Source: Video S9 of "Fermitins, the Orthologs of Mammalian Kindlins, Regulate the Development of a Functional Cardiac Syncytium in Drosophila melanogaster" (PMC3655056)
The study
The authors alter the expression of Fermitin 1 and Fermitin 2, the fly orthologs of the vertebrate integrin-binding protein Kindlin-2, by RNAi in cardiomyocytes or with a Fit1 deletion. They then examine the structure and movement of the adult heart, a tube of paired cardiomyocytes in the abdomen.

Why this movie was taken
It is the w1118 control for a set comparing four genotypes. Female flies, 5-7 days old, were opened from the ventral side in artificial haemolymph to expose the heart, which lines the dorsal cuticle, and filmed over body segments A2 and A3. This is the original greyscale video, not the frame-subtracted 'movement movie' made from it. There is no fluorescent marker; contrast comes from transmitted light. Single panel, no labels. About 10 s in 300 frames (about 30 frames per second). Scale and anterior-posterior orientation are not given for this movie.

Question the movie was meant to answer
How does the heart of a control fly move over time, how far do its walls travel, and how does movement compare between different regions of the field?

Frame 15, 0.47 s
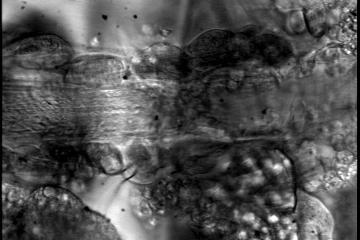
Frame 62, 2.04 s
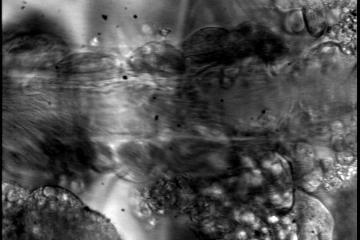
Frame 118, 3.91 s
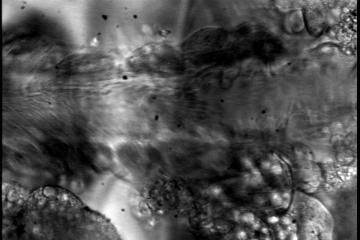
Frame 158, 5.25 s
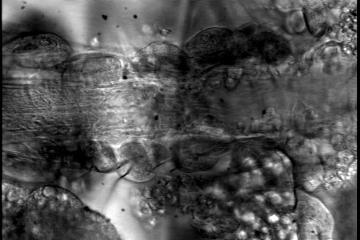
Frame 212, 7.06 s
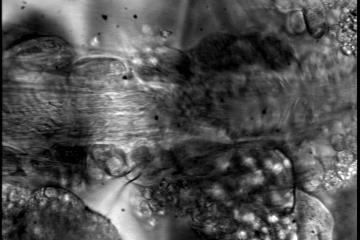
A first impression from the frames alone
A tent-shaped pair of lines rises from one wall late in each filling phase: possible ostium lips or valve flaps. Seen: in open-tube frames (1.40, 1.97, 2.84, 3.41, 3.71, 4.28, 7.12, 7.69, 9.13, 10.00 s) two thin lines meet at an apex pointing into the tube. While the tube is still reopening (6.56, 7.06, 9.40 s) the lines are nearly parallel. At 7.06 s they are close together, and two frames later, at 7.12 s, they form the tent. The figure is lost when the tube is narrow (3.11, 3.98, 8.83 s) and is weaker during the inward-shifted rests (4.85, 5.25, 8.56 s). Established: the adult fly heart has paired inflow ostia and internal valves built from specialised cardiomyocytes. Inference: these may be ostial lips parting during filling, which would tie the slow second phase of filling to inflow. Creases in the ventral wall, a cardiomyocyte boundary or a change in focus could look the same. The notes do not describe this structure.

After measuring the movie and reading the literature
Tent-shaped lines at heart wall: probably an ostium
In one beating control fly heart a tent-shaped pair of lines reappears at one spot on the wall soon after each contraction; it may be a known inflow opening, but no marker or tracer tests that, and the film does not show lips parting or blood entering.

What cannot be tested comes first. Whether this structure is an ostium, an inflow opening in the heart wall, needs a marker; whether it opens needs a tracer; whether it truly changes shape needs a focus series. The files contain none of these. A search of five other movies found no clear second example (0 of 5).

What is seen is a tent-shaped figure beside the lower wall at the far end of this one control heart. Two thin limbs rise from the wall and nearly meet at an apex pointing into the tube. I saw it in settled frames of 17 of the 17 beats I looked at singly, out of 21, faintly in the four inward-shifted rests. It was absent in three of three narrow-tube frames. It survives averaging over 16 beats. The right limb stands clear of fits elsewhere; the left limb alone does not.

Two parts of the description need correcting. The figure is drawn about 0.13 s after peak contraction and lasts about half the cycle, so it is not a late-filling event. The 'parallel pair' seen during reopening is probably the double outline of the left limb, which is still there when the tent is complete.

The direction of any shape change is uncertain. Row tracking gives a gap near the apex falling from 9.9 to 7.0 pixels with a constant base and a widening angle. An earlier line fit gave a narrowing angle. Early tracker values touch their limits, surrounding tissue drifts unevenly, and tissue is coming into focus when the tent appears. Neither method shows two tips parting, and neither demonstrates closing.

An ostium is the likeliest identity, at about 55%. The wall line stops where the tent begins. The paper's stained control shows unlabelled loops near both walls, and adult ostia form in the former larval aorta. Against it, the opposite wall carries no mirror-image tent. A wall fold or cell boundary, overlying muscle, or an intracardiac valve remains possible.

I found no mention of ostia or valves in the paper's text search, and Figs 1-4 and 6 do not name or plot the structure; Fig 5, which is not about these movies, was not opened. The nearest paper opened, PMC5044875, already describes adult ostia. Ostia are known inflow valves. Nothing new is established, and no link to the slow phase of filling was shown.

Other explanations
1. Fold or crease in the wall, or a cardiomyocyte boundary (about 27%). For: moves with neighbouring wall tissue, the double contour resembles a fold, changes when the tube rests displaced. Against: the wall line is interrupted there and the apex points into the lumen; neither is decisive.
2. Ventral longitudinal muscle or an alary fibre over the tube (about 12%). For: filmed from the ventral side. Against: alary fans are wide at the heart and taper away from it (established knowledge), opposite to an apex in the lumen. Ventral fibres not excluded.
3. Intracardiac valve cells (about 6%). For: valves occur in A2-A4. Against: the tent reaches only part-way across and no rounded cell pair is seen.
For all four, focus change can produce the appearance and disappearance. It does not explain why a V is present in settled frames.

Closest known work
PMC5044875 (opened), nearest: adult ostia form from svp cells of the former posterior aorta; valve pairs in A2-A4. Same structure class if this is an ostium; the passages read contain no film of adult ostial lips.
PMC11925464 (opened): haemolymph enters through ostia in diastole; S1 Video shows larval inflow tracts with the beat. Same behaviour class; larva, focused on the intracardiac valve.
PMC10130661 (opened): review; ostia are inflow valves and can be dysfunctional on high-fat diet.
PMC6121077 (opened): mosquito; notes two ostial pairs at the fruit-fly conical chamber. It cites Wasserthal 2007 on anterior ostial valves of Drosophila, which I did not open.
PMC2672055 (grasshopper flow; found in a check, not opened).
Left as new: nothing established, only an unlabelled sighting in one published movie.

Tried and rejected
Joint straight-line fit: switched between two edges of the right limb and gave the opposite angle trend; replaced by row tracking, which has its own window-limit problem at early phases and failed on the left foot in the 4 shifted beats. Regional shift first failed, then ran. 'Late in filling' rejected. 'Parallel lines part to form the tent' not supported; the pair is probably the left limb's double contour. Duplicate frames excluded. Search for the same tent in 5 other movies: 0 clear. Not run: regression against tube width, per-beat tracing of the double contour.

